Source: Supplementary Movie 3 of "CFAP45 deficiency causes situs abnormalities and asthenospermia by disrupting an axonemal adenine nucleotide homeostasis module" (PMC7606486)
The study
The authors study CFAP45, a protein of the axoneme of motile cilia and sperm flagella, in patients, mice and planarians. They made mice lacking Cfap45 exon 3 with CRISPR/Cas9 and filmed cilia and sperm.

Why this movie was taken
It shows motile cilia of the left-right organizer (node) of a living Cfap45 +/- mouse embryo, the heterozygous littermate control; a companion movie shows a -/- embryo. The node region was cut out, its cavity filled with culture medium, and viewed with an upright microscope and a 100x objective. No fluorescent marker is described for this recording; the images are greyscale and were processed in ImageJ. High-speed recording was at 100 frames per second for 2 s, and the printed clock runs from 0.00 to 2.00 sec. A white-framed inset at bottom right appears to be an enlarged view; its source region is not stated. No scale bar is visible in the frames supplied.

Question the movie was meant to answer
How do the nodal cilia of a heterozygous control embryo move, and how fast?

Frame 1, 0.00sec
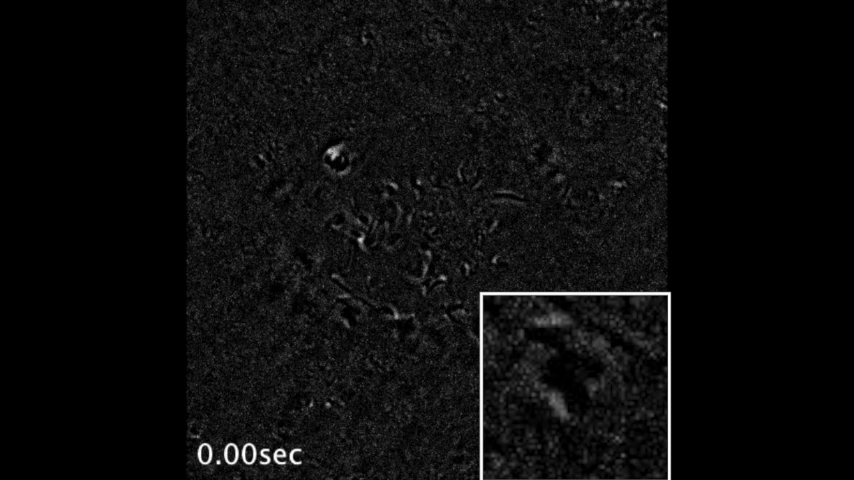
The mouse node is a shallow pit on the ventral surface of the early embryo, and it breaks left-right symmetry. From other work, most of its pit cells carry a single motile cilium, typically with nine outer doublet microtubules and no central pair. Dynein motors slide the doublets in sequence, so the cilium whirls, normally clockwise in ventral view at around 10 turns per second. Because its axis tilts toward the posterior, the leftward sweep passes far from the cell surface and drives fluid leftward; immotile cilia on the surrounding crown cells sense that flow. CFAP45 is thought to sit inside the doublets, where its loss could alter motor-driven bending. This embryo keeps one intact Cfap45 allele, so it sets the baseline for the knockout.

Short arcs, hooks and a few longer rods cluster in the central region, as expected for cilia caught at different phases and tilts, with no obvious shared phase. The plain background suggests that stationary tissue was subtracted, so these arcs probably mark cilia already moving, and paired bright and dark edges may be successive positions of one shaft. In the inset, separate arc segments surround a dark centre, possibly part of a circular path. A single frame gives neither direction nor frequency.

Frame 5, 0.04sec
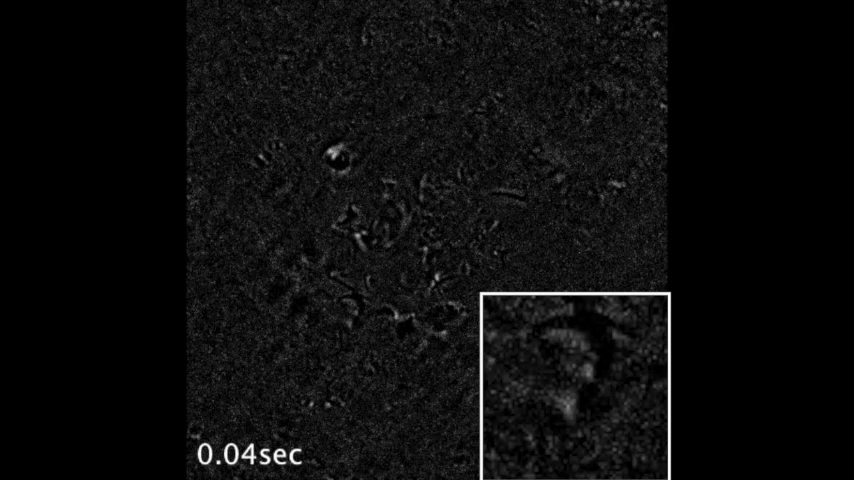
The control cilia are beating: within 40 ms several in the pit change bend and position while staying near the same spot, as expected of anchored shafts driven by axonemal dyneins. In the inset, a dark curved band, probably the shaft itself or its optical shadow, shifts stepwise from the middle toward the outer edge and opens into a wide arc. The bright patch below it barely moves and may lie near the ciliary base. About such a base the sweep would be clockwise as displayed, but only part of a turn is seen, so direction and frequency remain open; at the roughly 10 turns per second known from other work, 40 ms would cover about 40% of a cycle.

Neighbouring cilia change differently, giving no sign of a shared phase. Contrary to my first note, not every visible feature is a moving cilium, since the isolated rod and round body hardly change, and the inset's dark centre is itself moving rather than an empty orbit.

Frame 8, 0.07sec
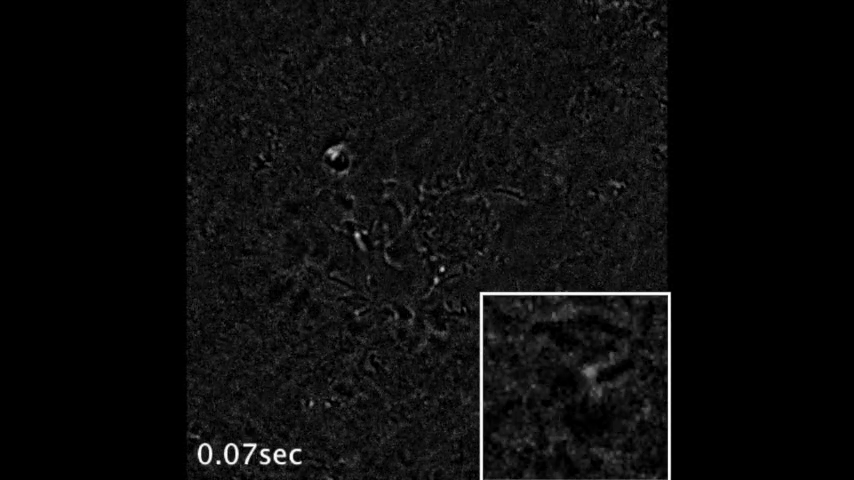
The enlarged cilium continues its swing about a fixed anchor. Its dark shaft, first an arc over the upper and outer side, becomes a hook by 0.06 s, with the proximal part reaching outward and the distal part still bent back toward where it came from. By 0.07 s only a short, straight segment projects from the central bright spot. This supports a clockwise sweep as displayed, with the tip trailing, probably because viscous drag bends the shaft as dyneins drive it around. The shortening could mean that the cilium now points more toward the viewer or that its tip has left the focal plane, as expected on a tilted cone. A full turn is not yet seen, so frequency stays open.

The lower patch I proposed as the base fades, so the persistent central spot is the better candidate. The faint upper arc that remains may be a subtraction residue or another cilium.

Elsewhere in the pit, hooks and arcs reshape out of step while the isolated rod stays nearly still.

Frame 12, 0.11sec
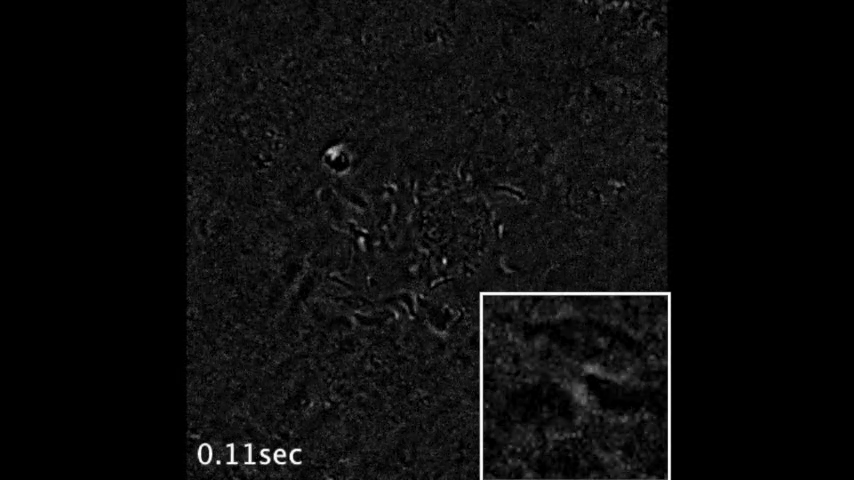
The enlarged cilium keeps sweeping clockwise as displayed, but slowly: its dark shaft turns from slightly above to slightly below horizontal, roughly 50° in 40 ms. The visible shaft lengthens by 0.09 s while still anchored near the central bright spot, so the earlier shortening was probably tilt or defocus. A long projection with slow rotation would fit a shaft lying low over the cell surface, where drag is higher, though uneven dynein activity could also slow it. If this is one shaft throughout, it has made less than a full turn in 110 ms and is slower than 10 turns per second so far.

A blurred dark patch moves from below the base to its opposite side, also clockwise, perhaps a neighbouring out-of-focus cilium. The upper arc stays put, favouring subtraction residue over a beating cilium.

At the pit margin, two short arcs that had faded by 0.07 s brighten again. The nearer one swings more upright, while the other re-forms as a hook and spreads into a crescent by 0.11 s, probably cilia turning back into the plane of focus. Neighbours still show no shared phase.

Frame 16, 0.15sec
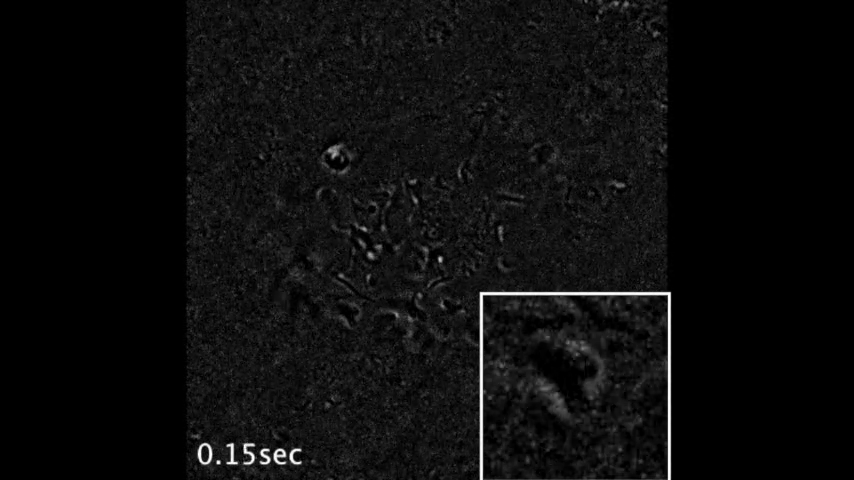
The enlarged cilium appears to leave its slow, low-lying phase. Its dark shaft swings a little further clockwise by 0.12 s, then shortens to a knob near the base by 0.14 s, as expected if it tilts toward the viewer or leaves focus. The dark patch on the opposite side sharpens into a diagonal band at 0.13–0.14 s, while the knob is still visible beside it. Knob and band are present together and have separate lower ends, so a neighbouring cilium with its own base remains the better reading, although an optical shadow is possible. At 0.15 s the two overlap in a broad, hooked body edged by a bright arc.

The dark centre with surrounding arcs recalls the state at 0.00 s. If a cycle is closing, it takes about 0.15 s, or 6–7 turns per second, but the overlap hides the shaft's path, so this needs a second turn to confirm.

Elsewhere, a cilium at the pit margin straightens from an arc into a rod, while others form new hooks, still without a shared phase.

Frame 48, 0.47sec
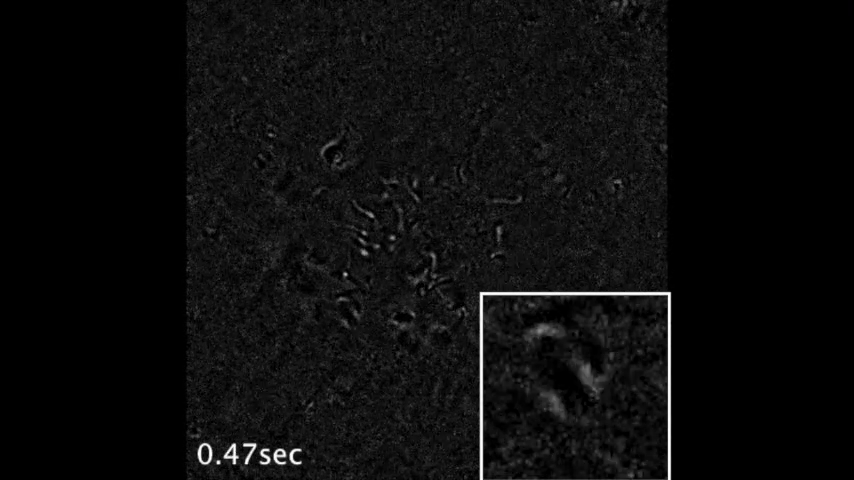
The enlarged control cilium repeats its whirl, which makes the earlier frequency estimate firmer. Its dark shaft passes from above to below horizontal between 0.36 and 0.40 s, still clockwise as displayed, then shrinks to a knob by 0.43 s and arches back over the far side by 0.45 s. At 0.47 s it closely resembles its state at 0.32 s, giving about 0.15 s per turn, or 6–7 turns per second. The same sequence recurs about 0.30 s after the first pass, consistent with two turns.

The dark patch also comes back at the same phase of the cycle. At 0.30 s and again at 0.45 s it stands as a separate band, nearly parallel to the arching shaft and with its own lower end, which favours a second cilium of similar rhythm over a bend of the first; a shadow is not excluded.

The long, low-lying phase again lingers near one direction. I had favoured drag, but viewing a tilted cone from above could by itself slow the apparent rotation there.

The isolated rod, nearly still at first, tilts and by 0.47 s has a hooked end, so it may be a slowly moving cilium. The crescent-shaped cilium at the pit margin is fully spread near 0.12 and 0.35 s, a cycle of about 0.23 s, so it turns more slowly than the enlarged one.

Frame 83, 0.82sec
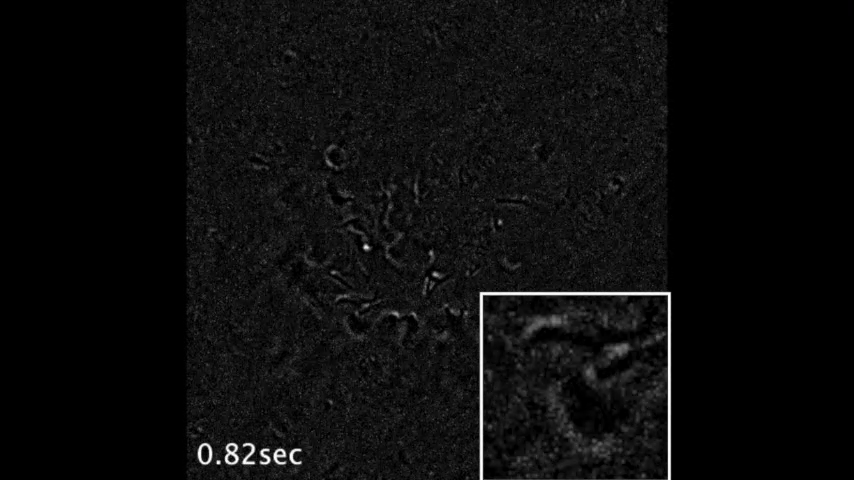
The enlarged cilium keeps a steady rhythm, as expected if its dyneins stay supplied with ATP. Its dark shaft is horizontal near 0.69 s, about 0.30 s after the pass near 0.38 s, and the short segment at 0.82 s recalls the one at 0.07 s. Five turns in 0.75 s again give 6–7 per second for this cilium.

The turn is uneven as seen from above: the long shaft crosses only about 30–40° from 0.67 to 0.71 s, then shrinks to a knob that is still visible at 0.77 s, arches over the top at 0.78–0.79 s and reaches outward again by 0.81 s. A tilted cone, drag near the cell surface, or both could explain this. The broad band on the far side at 0.74–0.77 s is not this shaft, because the knob is present beside it; the band turns clockwise about its own lower end and is steep by 0.79 s, as a second cilium would.

The upper arc persists through most phases of the whirl, dims only near 0.75 s and returns, so it follows neither shaft and may be a slow or defocused structure, or residue.

Other pit cilia also still beat. The marginal crescent cilium goes from its short pose near 0.49 s to the next near 0.72 s, again slower than the enlarged pair.

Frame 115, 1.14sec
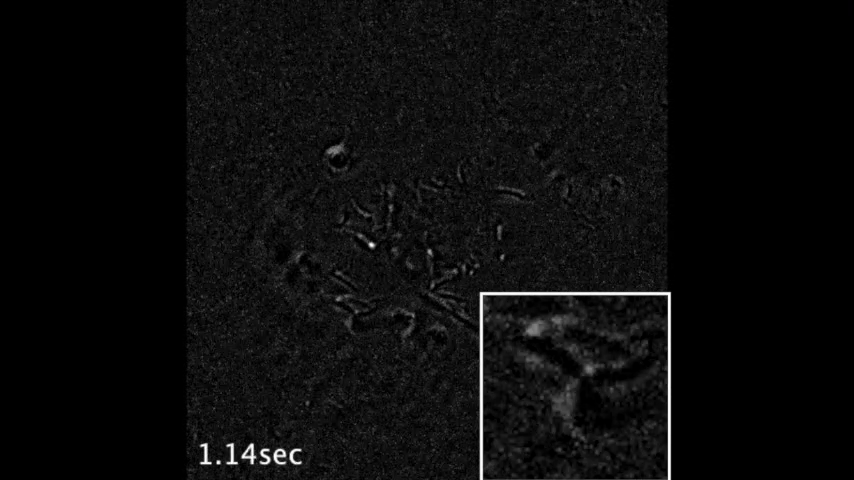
The enlarged control cilium holds its rhythm past one second, with no sign that its motor is running down. Its dark shaft lies just below horizontal at 0.99 s and is back near horizontal at 1.14 s, almost one turn later. Counting from the pass near 0.09 s, seven turns take about 1.05 s, again 6–7 per second. The turn keeps its shape: the shaft stays long through 1.01 s, shortens by 1.05 s and reaches up and outward again by 1.11 s.

The lower patch completes a clockwise turn of its own: it lies on the far side at 0.90 s, below its base at 0.99 s, on the far side again by 1.05 s, and is steep by 1.11 s before passing under the base at 1.14 s. That supports a second cilium, though an optical shadow is not excluded.

A third, long dark band under the upper arc behaves differently. It tilts and lengthens slowly between 0.85 and 1.14 s until its inner end meets the central spot, so the limb opposite the shaft at 1.14 s is this band. It does not follow the 0.15 s rhythm and may be a slowly shifting, non-whirling cilium or cell edge.

Elsewhere in the pit, long straight shafts fan out by 1.12–1.14 s while the crescent at the margin shrinks to a dot, so neighbours still beat out of step.

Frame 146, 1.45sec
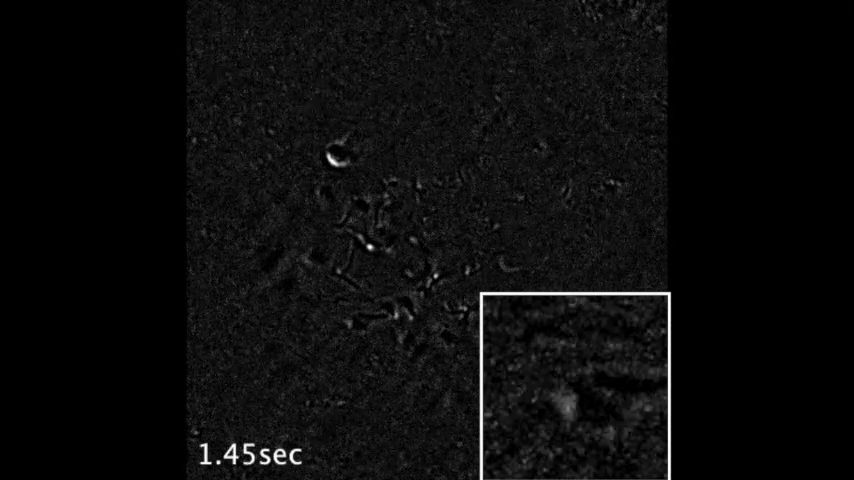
The enlarged control cilium is still whirling clockwise as displayed at its earlier pace, so its dynein-driven beat shows no decline after nearly 1.5 s. Its dark shaft is near horizontal at 1.30 s and again at 1.45 s; counted from the pass near 0.09 s, nine turns in about 1.36 s give 6.6 per second. The path also repeats: the shaft dips below horizontal by 1.32 s, shortens to a knob by 1.34–1.35 s, arches over the top by 1.39 s and reaches outward again by 1.43 s.

The second cilium is especially clear here. Its band lies below the arching first shaft at 1.39 s, then swings clockwise about its own lower end until nearly upright at 1.43 s. Its matching rhythm could reflect hydrodynamic coupling or chance, and an optical shadow remains possible.

The isolated rod bends down until 1.28 s, springs back by 1.32 s, hooks by 1.40 s and nearly vanishes at 1.44–1.45 s. These changes follow no repeating rhythm so far, so it may be pushed or tilted out of focus rather than whirling. The marginal crescent is short at 1.30 s and spreads again from 1.36 s, so this neighbour keeps different timing.

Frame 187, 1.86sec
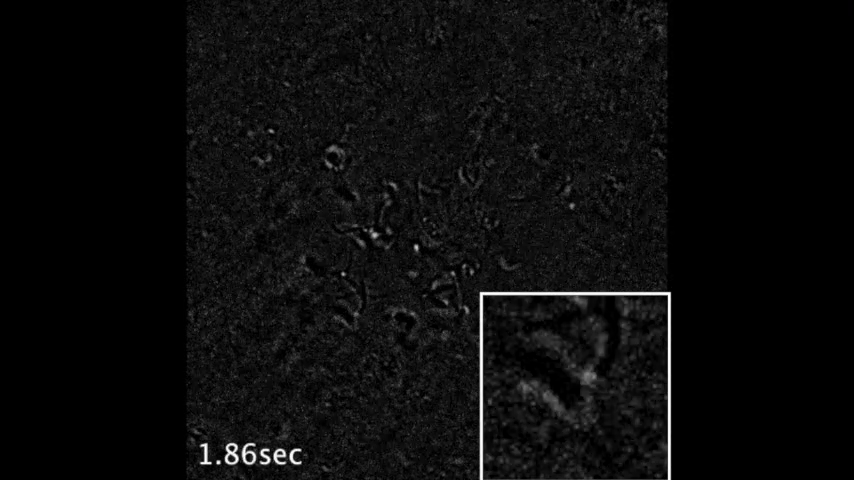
The enlarged control cilium is still whirling clockwise as displayed near the end of the recording, so its dynein-driven beat lasts without visible slowing. Its dark shaft is horizontal at 1.75 s, and the upright pose at 1.86 s repeats that at 1.71 s, one turn of about 0.15 s. Counted from the pass near 0.09 s, eleven turns in 1.66 s again give 6.6 per second. That is below the roughly 10 usually assumed for nodal cilia (PMC6124027), perhaps through temperature or natural variation; one cilium cannot represent the pit or show an effect of losing one allele.

A second cilium is better supported: separate dark bands lie side by side at 1.82–1.84 s, and the lower one also repeats its pose from 1.71 to 1.86 s. Their matched timing may reflect hydrodynamic coupling.

The upper arc persists while the shaft points outward and shortens, so it stays independent of the whirl and may be residue or a slow third structure. The marginal cilium turns from dot to crescent by 1.80 s; its spread poses near 1.40, 1.62 and 1.85 s give about 0.22 s per cycle, so cilia in this pit differ in speed. Others across the pit still beat.

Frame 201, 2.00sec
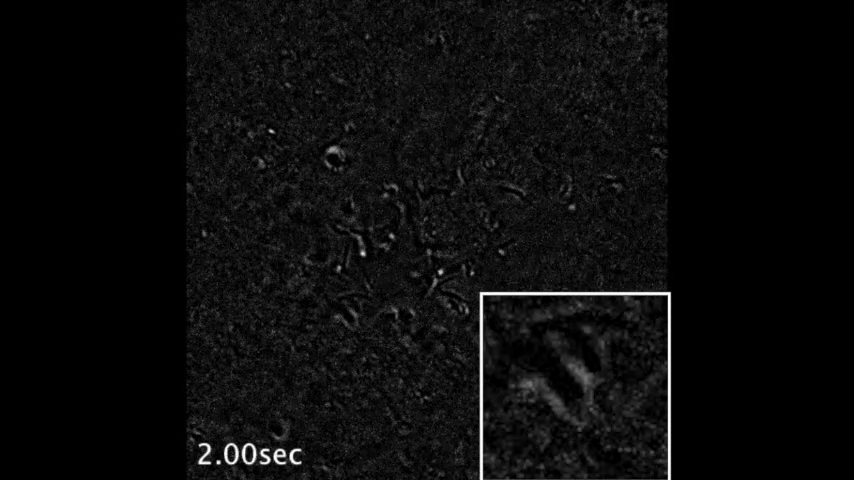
The enlarged control cilium completes nearly one more clockwise turn (as displayed), so its dynein-driven beat runs through the whole recording without visible slowing. Its dark shaft leans outward at 1.88 s, lies horizontal at 1.91 s, shrinks to a knob by 1.95 s and re-emerges on the far side by 1.98 s. Twelve turns from the pass near 0.09 s take about 1.82 s, still 6.6 per second.

The second cilium gains support: at 1.93 s the lower band points away from the first shaft, yet by 2.00 s the two lie nearly parallel. A fixed shadow would not change angle like this, so two shafts probably share a period while differing in tilt or phase; whether fluid couples them is a guess.

Elsewhere, the isolated rod returns by 1.88 s, tilts slowly and curves. The marginal crescent shrinks to a dot again; it has made eight cycles between its spread poses near 0.12 and 1.85 s, about 4.6 per second, so this cilium is slower than the enlarged pair. The movie therefore shows sustained rotation in a heterozygote at rates that differ between cilia, but not the flow they drive.

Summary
The mouse node breaks left-right symmetry with motile cilia. In other work, dyneins whirl each shaft and a posterior tilt turns that rotation into leftward flow. In this heterozygote, the enlarged cilium, which sits in the lower part of the pit as displayed, is already sweeping by 0.04–0.07 s and stays anchored throughout. Its shaft lies long and low near 0.09–0.12 s, shortens to a knob by 0.14 s, then arches over the far side and reaches outward again. The sequence recurs about every 0.15 s: poses match at 0.32 and 0.47 s, 1.30 and 1.45 s, and 1.71 and 1.86 s. Its rate is 6.7, 6.5 and 6.6 turns per second in successive thirds of the recording, so the motor does not visibly slow. The long phase, when the shaft turns slowly, fits a tilted cone, drag near the cell surface, or both. A second shaft beside it whirls the same way at nearly the same rate, while other pit cilia keep their own timing. Flow was not visible.

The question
The movie answers most of it. The enlarged control cilium rotates clockwise as displayed, about a fixed base, with twelve turns between 0.09 and 1.91 s, or 6.6 per second. Other cilia differ: the marginal crescent cilium makes eight cycles in 1.73 s, about 4.6 per second, and most other regions with a clear repeat fall between about 4.5 and 8 per second, with one near 3. That is at or below the roughly 10 per second usually assumed for nodal cilia (PMC6124027). These are the clearest regions, not a full census, so the pit average is only approximate. The embryo's axes are not marked, so tilt and flow direction are open. In the companion −/− movie the enlarged cilium also turns clockwise, but only about twice per second. One embryo of each genotype, with chosen cilia, suggests slowing but cannot establish it, and there is no +/+ movie to test the lost allele.

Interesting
First, the two neighbouring shafts stay within about a third of a turn of each other for 1.8 s, at about 6.5 and 6.4 turns per second, a tighter match than between the first shaft and other parts of the pit. Their angle still changes: opposed at 1.93 s, nearly parallel at 2.00 s. This could be hydrodynamic coupling or chance. Confidence is moderate, since image processing can create false bands. Tracking both in unprocessed images, then raising medium viscosity, would test it.

Second, the isolated rod barely changes from 0.00 to 0.11 s, hooks by 0.47 s, springs back near 1.32 s, nearly vanishes at 1.45 s and is curved at 2.00 s, with no repeating period. It could be an immotile or weakly active cilium bent by its neighbours' flow. I am fairly sure it does not whirl as the enlarged cilium does, but unsure why. Dynein inhibition plus bead tracking could separate these.

Third, the round body shifts and changes contrast over hundreds of milliseconds, without a 0.15 s rhythm. It may be a loose cell or fragment rocked by flow or focus drift. Confidence is low; beads and a membrane dye would help.

